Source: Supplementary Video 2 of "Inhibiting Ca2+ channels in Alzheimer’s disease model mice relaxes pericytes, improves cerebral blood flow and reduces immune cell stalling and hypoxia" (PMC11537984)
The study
The authors use in vivo two-photon imaging and blood flow measurements in mice to ask how calcium entry through L-type voltage-gated calcium channels affects pericytes, the contractile cells on brain capillaries, in an Alzheimer's disease (AD) model. Nimodipine blocks these channels and crosses the blood-brain barrier.

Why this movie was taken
It shows a pericyte on a first branch order capillary (the first branch off a penetrating arteriole) in the barrel cortex of a living AD mouse (APP NL-G-F crossed with NG2-CreERT2-GCaMP5G), in connection with intravenous nimodipine. Green is the calcium sensor GCaMP5G, expressed in mural cells and brighter when calcium rises; the pericyte is labelled with an arrow. There is one image panel. Related recordings were made at 2 Hz in a single plane. The printed clock runs from 0.0 to 59.5 sec; it may restart between a recording before and one after the drug, which the two frames seen do not settle. Scale bar 10 µm.

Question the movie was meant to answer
Does nimodipine affect calcium in the pericyte soma and processes, and the capillary's diameter?

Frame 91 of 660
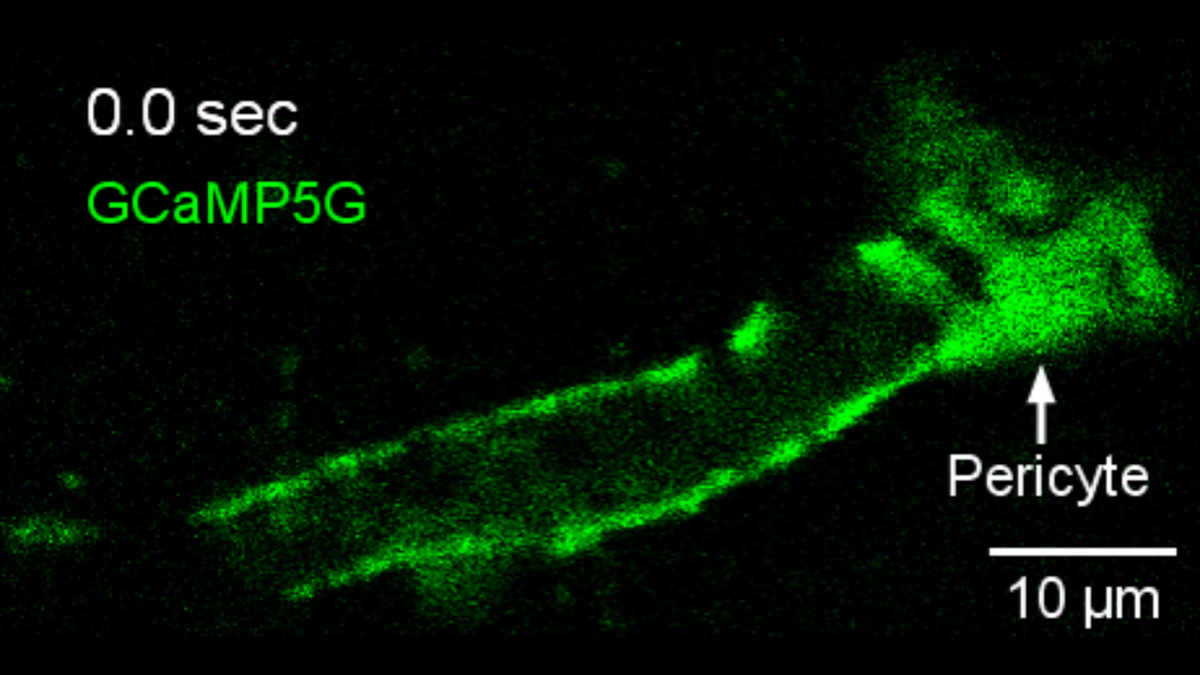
A contractile pericyte wraps a first branch order capillary in the cortex of a living AD mouse, its soma giving off processes that run along and around the endothelial tube. The capillary itself is unlabelled, so the GCaMP5G-filled processes trace its two walls as thin lines, roughly 6–7 µm apart, with a darker lumen between them. From other work, pericytes near the arteriole carry smooth muscle actin: depolarisation opens L-type calcium channels, and calcium entering the cell (amplified by store release and chloride channels, PMC9057602) activates myosin, so the processes tighten and raise resistance to flow. In AD models, amyloid β is thought to push this balance toward constriction through reactive oxygen species and endothelin. Nimodipine, by blocking the channels, tests how much of the calcium and tone depends on this entry.

The opening title card names this as a first order pericyte before intravenous nimodipine, so the cell is seen here at its baseline. GCaMP5G signal is present in the soma and along the processes, with brighter patches on both walls and on a short process beside the soma. That fits calcium above the sensor's detection floor and perhaps local hot spots, but sensor amount and cell thickness in the optical plane also set brightness, so one frame cannot give the calcium level. The lumen is open, with no obvious focal pinch.

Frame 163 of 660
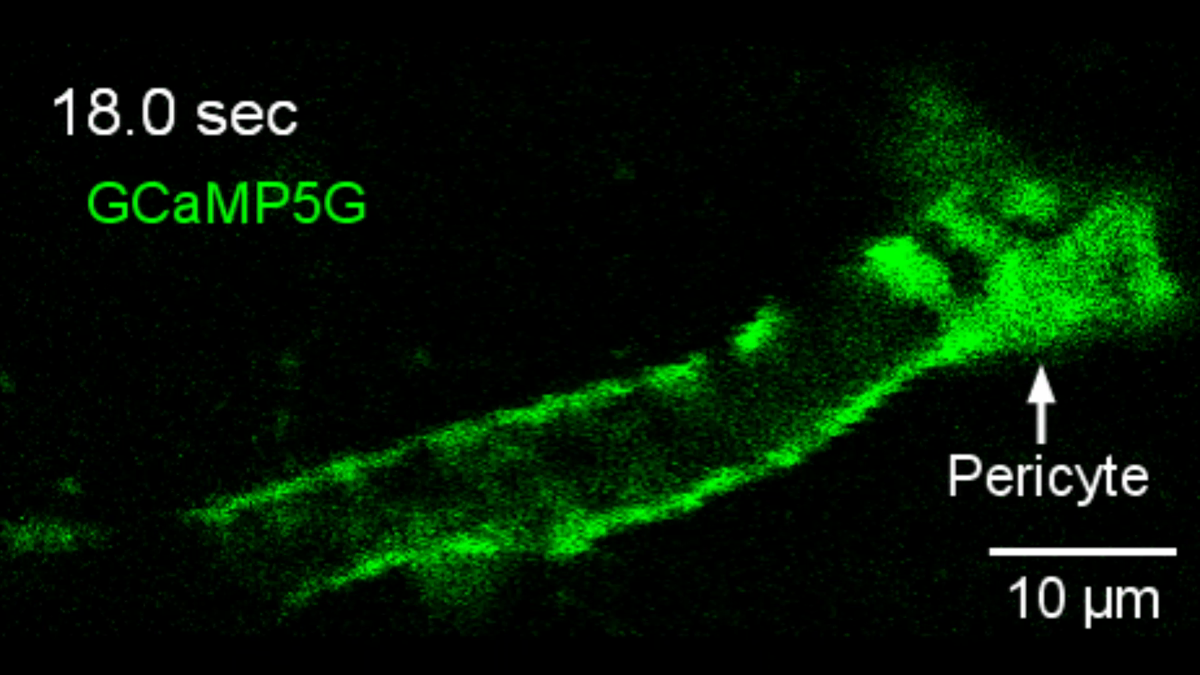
The pericyte raises calcium in one stretch of process after another before the drug, and now and then in both walls together, while its soma takes little part. A far stretch of the wall opposite the soma brightens in GCaMP5G by about half at 4–4.5 s. From about 5 to 9 s the process end nearest the soma on that wall and much of the soma-side wall rise together, the soma-side wall by about 25% at 6–8 s, with no matching rise in the soma. A stretch of the soma-side wall then brightens again at 12–14 s, and part of the opposite wall at 15–16 s. The short process beside the soma fluctuates throughout, at about 7, 10, 14 and 17 s. These differences in place and time argue against a field-wide intensity shift, though focus movements could mimic some changes in thin processes. In other work, L-type channel openings and store release give such local signals, but this movie cannot separate the two.

The capillary narrows slightly as both walls brighten, from about 6.7 to 6.5 µm between 4 and 8 s, and stays there to 18 s. A change this small is near the measuring limit, but its direction fits calcium-driven contraction. The single-site events that follow add nothing visible to it.

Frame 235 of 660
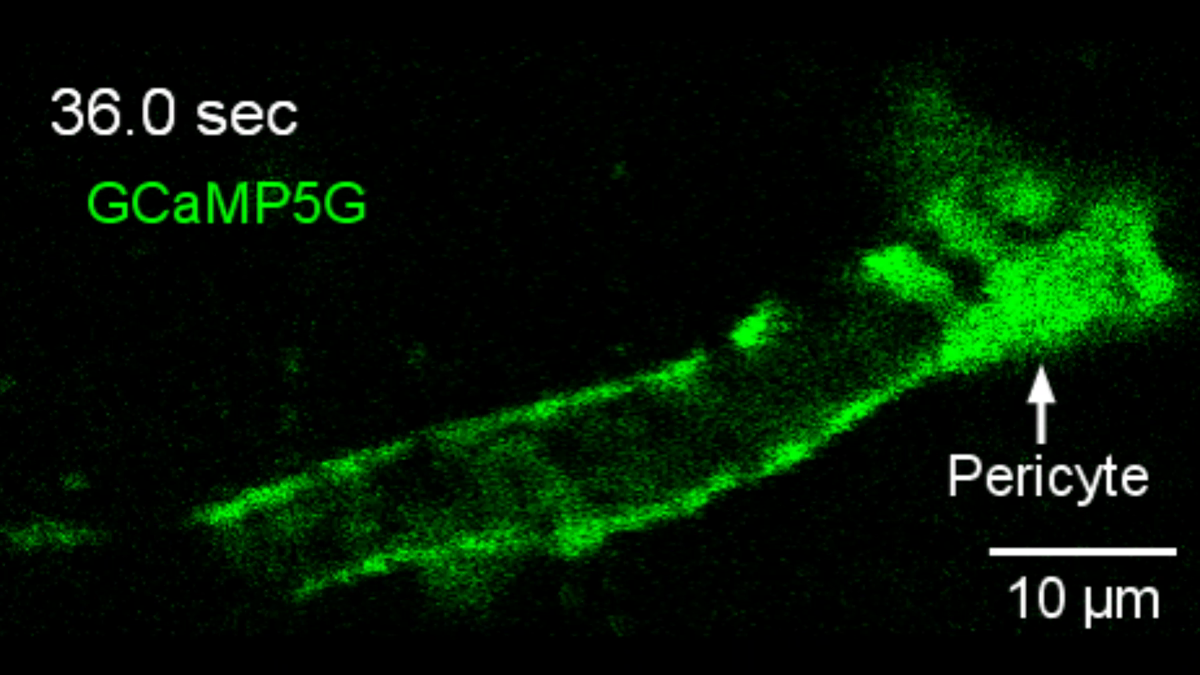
The pericyte keeps up its patchy calcium activity without a lasting, cell-wide change, and the active sites move along the walls. The middle of the soma-side wall brightens in GCaMP5G by about a quarter at 21–23.5 s. The process end on the opposite wall gives only brief flickers, up about 40% at 27 s and back down within half a second. The clearest event is at the far end of the soma-side wall, up nearly half at 29.5–31 s while neighbouring stretches stay flat. The short process beside the soma dims around 24–25 s and is bright at about 29 and 33 s. The soma, its junction and its far side all dim together by some 10–20% at 24–26.5 s and then recover. That could be a brief fall in calcium, but a slight focus shift would act on the whole soma in the same way.

These local changes would fit intermittent channel opening and store release in separate stretches of process, with clearance between them. A faint band crossing the tube at 36 s may be an encircling process drifting into the plane or brightening.

The lumen stays near 6.5 µm and widens by only about 0.1 µm, so these brief events produce no visible constriction.

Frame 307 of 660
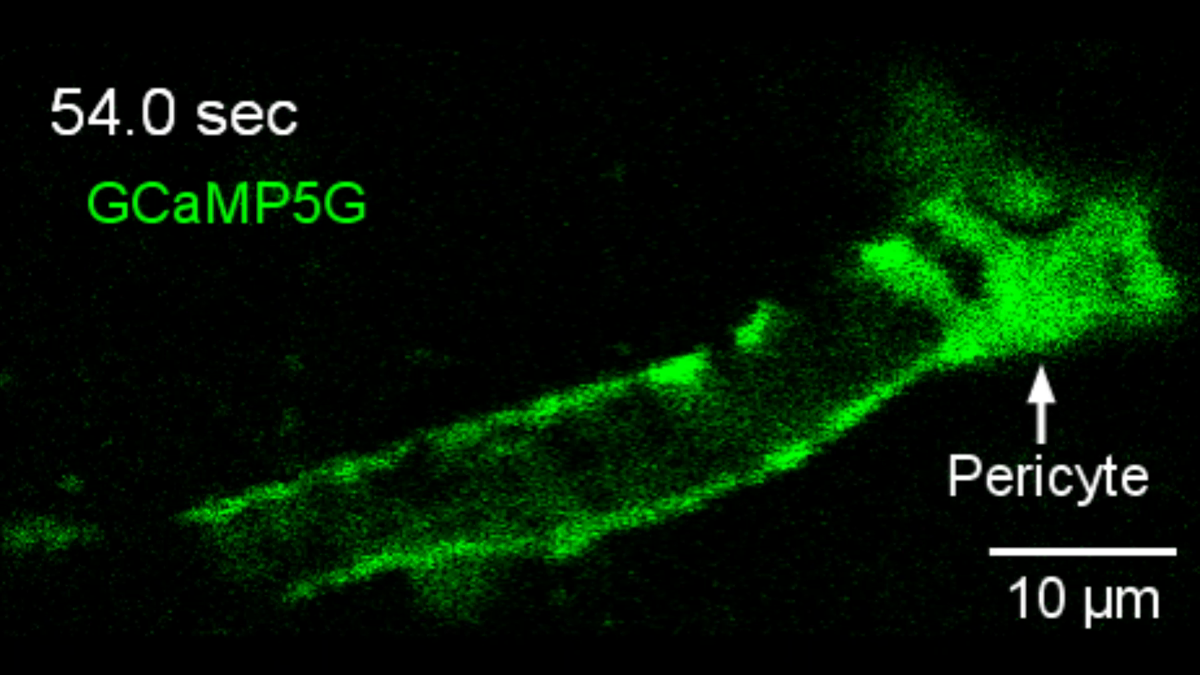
The pericyte's soma now joins in with brief changes of its own, while its processes go on signalling separately. The soma and its junction with the wall process brighten together in GCaMP5G by about 10% at 39–40 s, and the soma again at 44.5 s. It then drops about 20% within 2 s, just as the isolated process segment on the opposite wall and the wall process near the soma are brighter. Because neighbours move in opposite directions, this is not a field-wide change, though a slight focus shift could still contribute. The short process is bright at about 44.5, 48 and 53 s and dimmer between, so it fluctuates repeatedly rather than staying up. The process end on the opposite wall flickers at 47.5 s and is up by a third to a half at 53–54 s. Its recurrence probably reflects a preferred site of channel opening or store release.

The middle of the soma-side wall is at its dimmest from about 37 to 44 s, and the faint band crossing the tube has largely faded by 42 s.

The lumen drifts from about 6.6 to 6.7 µm. A slow easing of tone could explain that, but it is too small to tie to calcium, and the brief signals leave no visible mark on contraction.

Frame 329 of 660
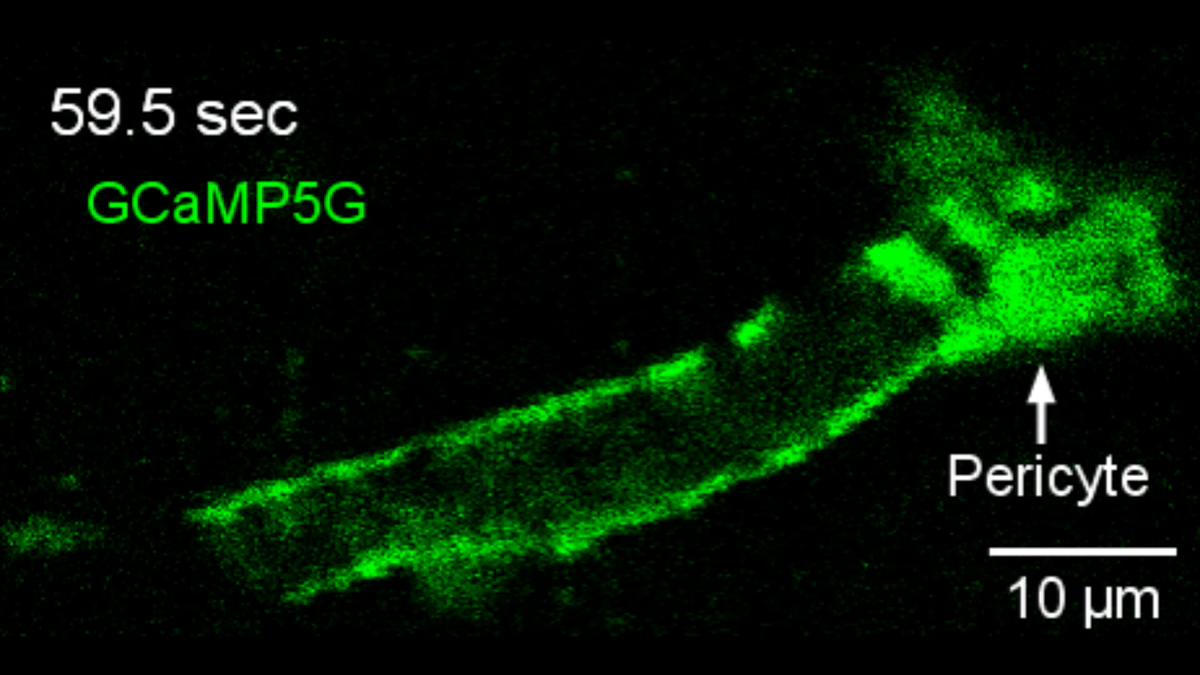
The pericyte ends this 59.5 s recording as it began, with calcium flickering in separate stretches of process and no sustained cell-wide change. The process end on the wall opposite the soma, up by about half in GCaMP5G at 54 s, is nearly back by 55 s, so this event lasts about a second. As it fades, a stretch farther along the same wall rises by nearly half at 54.5–55.5 s, and the isolated segment nearer the soma brightens at about 55–55.5 s. The soma-side wall follows elsewhere: its middle at 57–57.5 s and its far end at 59.5 s. The short process beside the soma dips at 55.5 s and is bright along more of its length at 59.5 s. Such separate timing in neighbouring stretches fits local calcium entry or store release, rapidly cleared by pumps, although tiny focus shifts could contribute.

The soma varies by only about a tenth and the walls stay about 6.6–6.7 µm apart, so the vessel's tone is probably set by steadier calcium and contractile activity rather than by these brief signals. This is all still before the drug, so no effect of nimodipine can be judged yet.

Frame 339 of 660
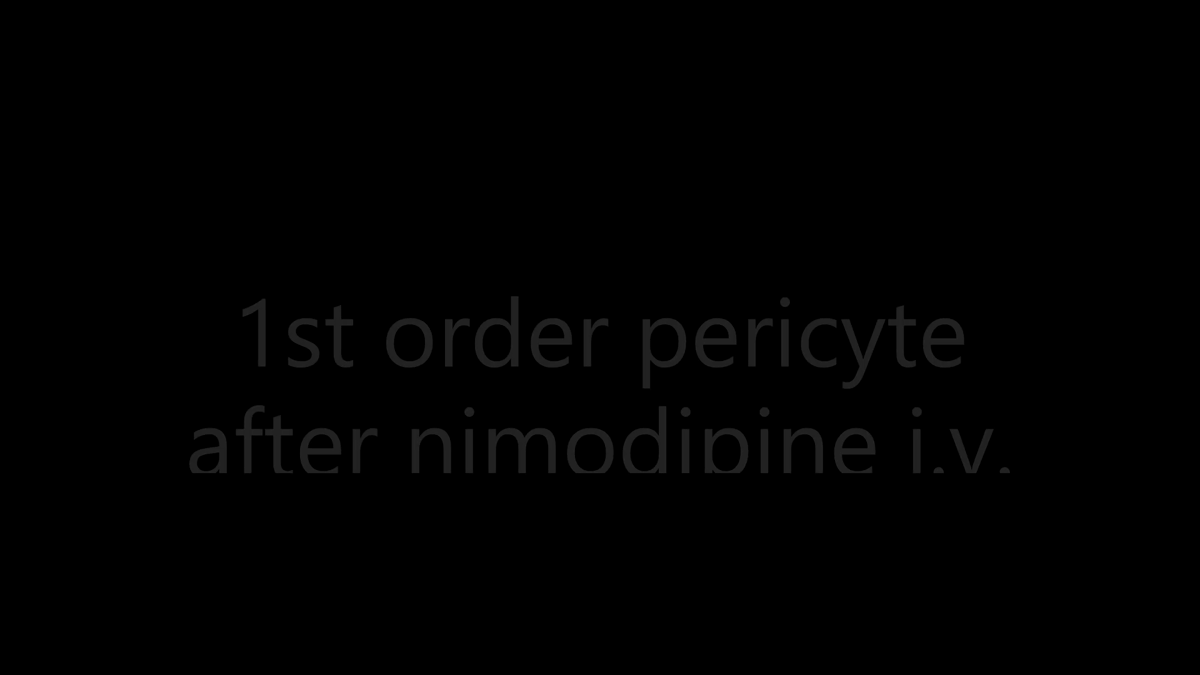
The pericyte is out of view here: a title card, "1st order pericyte after nimodipine i.v.", replaces the recording, so the missing GCaMP5G signal is not a fall in calcium. The pre-drug state to compare with is now complete: frequent local flickers in the processes, a soma that varied by about a tenth, and a lumen whose walls stayed 6.4–6.8 µm apart. The time between drug and next recording is not given.

Between the two recordings, nimodipine will have reached the pericyte and begun blocking its L-type channels. If entry through them sustains the resting calcium, GCaMP5G should be dimmer in soma and processes, and the lumen wider as myosin activity falls. If the local flickers persist, store release or other channels probably feed them. Intravenous nimodipine also relaxes arteriolar smooth muscle and can lower blood pressure, so a change in capillary width alone would not prove a direct action on this pericyte. In healthy mice, though, nimodipine put directly on the cortex dilated such vessels without changing blood pressure (PMC12491807).

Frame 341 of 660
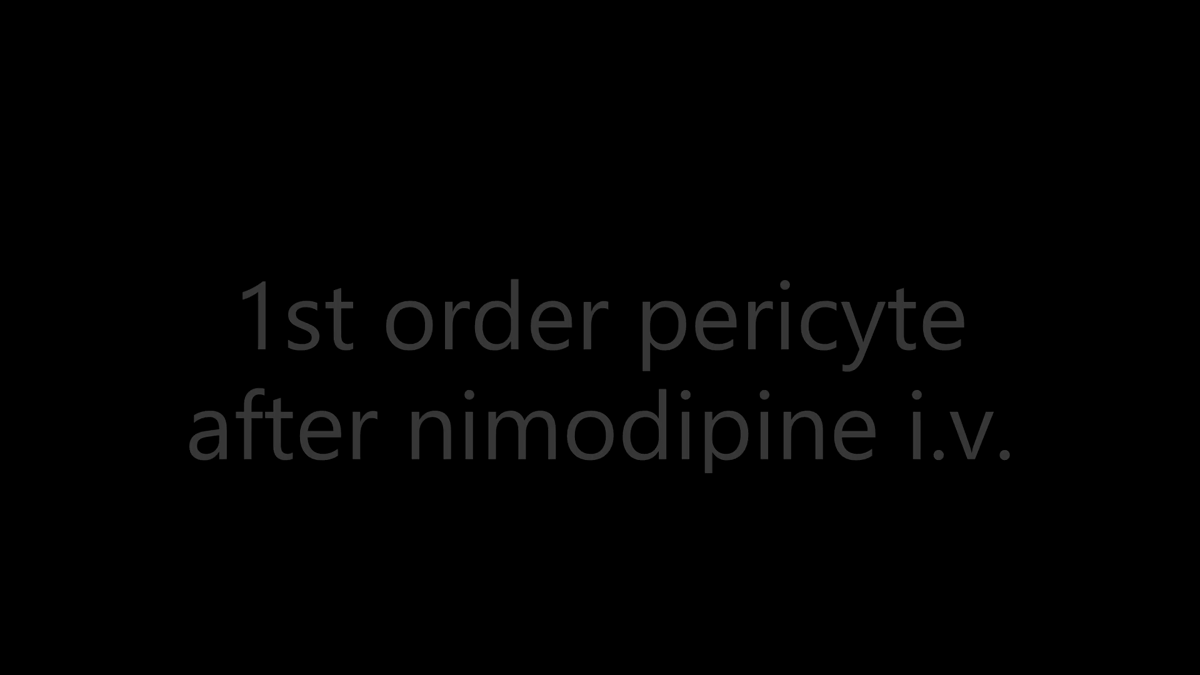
The pericyte is still out of view behind the title card, so these frames carry no information about its calcium or the capillary's width. The baseline reading stands, and no effect of nimodipine can be judged yet. The card names a first order pericyte after the drug but does not say it is the same cell. When the recording returns, the shape of the soma and the course of its processes along the two walls should settle that, and only a match in cell and focal plane would let GCaMP5G brightness and lumen width be compared directly with the pre-drug state.

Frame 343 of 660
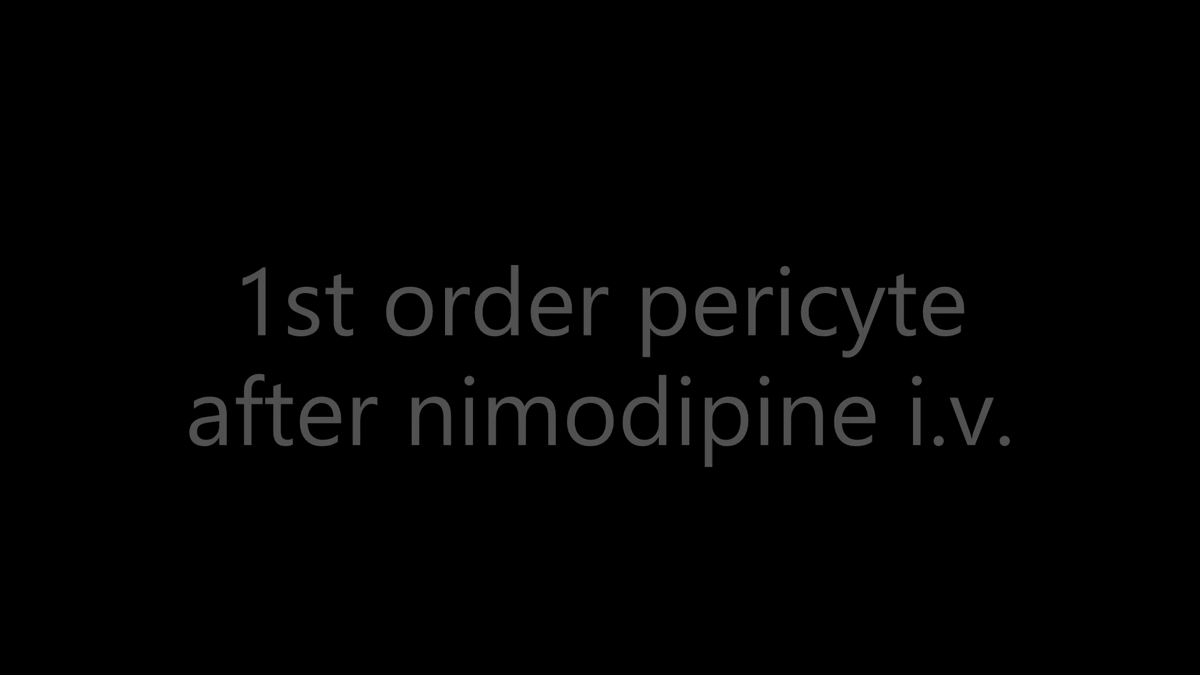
The pericyte remains out of view behind the title card announcing the post-nimodipine recording, so these frames show nothing new about its calcium or the capillary's width. The brightening here is the card fading in, not a GCaMP5G signal. The pre-drug state is still the only evidence: scattered flickers in the processes, a broadly steady soma and an unchanged lumen. No effect of nimodipine can be judged yet.

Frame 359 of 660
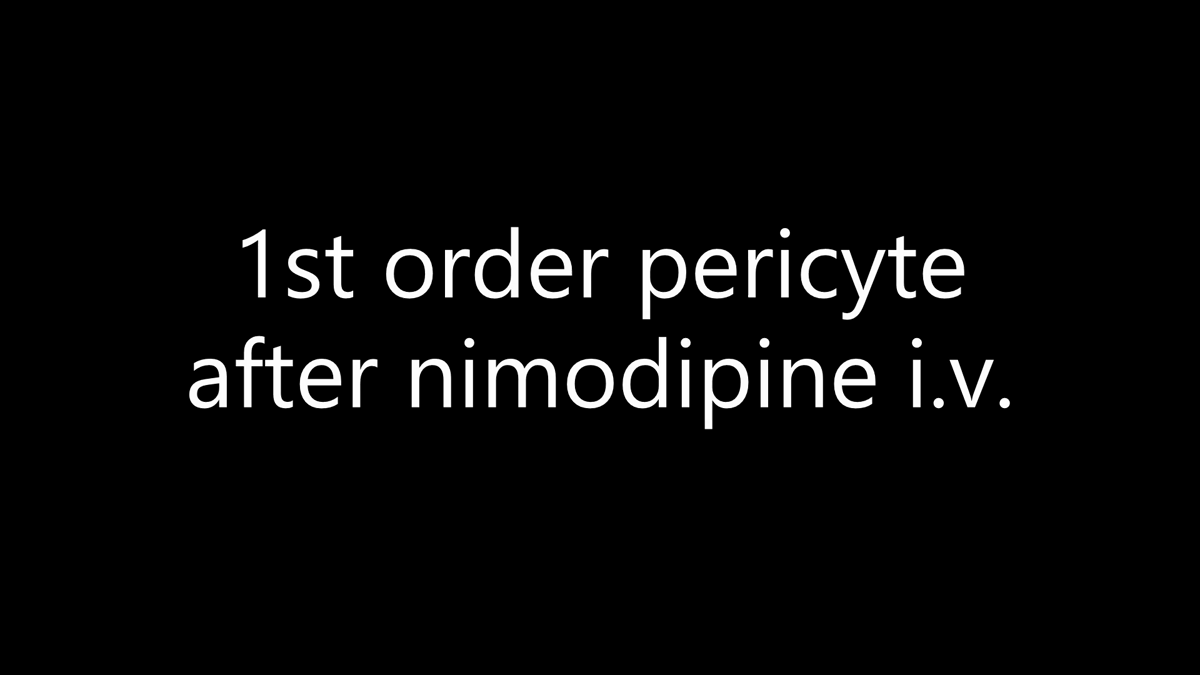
The pericyte and its capillary stay out of view while the title card for the post-nimodipine recording is held, so this interval adds nothing about calcium or lumen width, and no effect of the drug can be judged yet.

When the cell returns, where GCaMP5G changes will matter as much as whether it does. A fall shared by soma and processes would fit a steady L-type channel contribution to resting calcium, whereas loss of the process flickers alone would point to channel openings triggering the local events. The sensor has a limit here: GCaMP5G responds weakly near low resting calcium, so a modest fall in the soma could be hard to see even if the pericyte relaxes. A wider lumen with little GCaMP5G change would therefore not rule out an effect on calcium, though it could also come from altered pressure upstream.

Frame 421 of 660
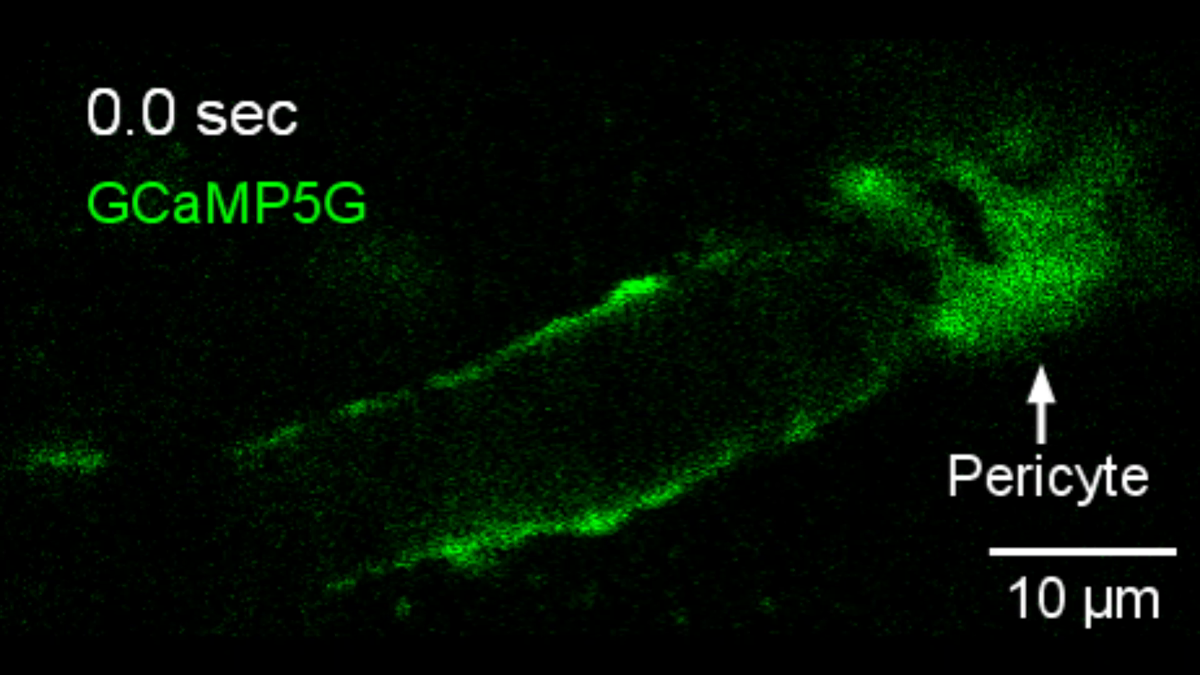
The pericyte's capillary is open wider after nimodipine: the GCaMP5G-outlined walls lie roughly 9–10 µm apart, against 6–7 µm at baseline. The short process beside the soma, the bright process end on the opposite wall and a now faint isolated segment all have counterparts before the drug, so this is probably the same cell. A different focal plane could account for part of the width difference, but the walls are as thin and sharp as before, which argues against a cut far from the tube's middle. Blocking L-type channels would reduce calcium entry, lower myosin activity and let the processes yield to blood pressure, although upstream arteriolar relaxation could add to the dilation. In healthy mice nimodipine likewise widened first branch order vessels (PMC12491807).

GCaMP5G is also dimmer in most of the cell: by about 40% in the soma, and by about two thirds in the wall process beside it. The process end on the opposite wall and a separate structure beyond the far end of the vessel keep their earlier brightness, so a general loss of light is unlikely. The direction fits lower resting calcium, but the soma's outline has changed, so focus could contribute. The clock restarts at 0.0 s, and the dilation and dimming both happened off camera.

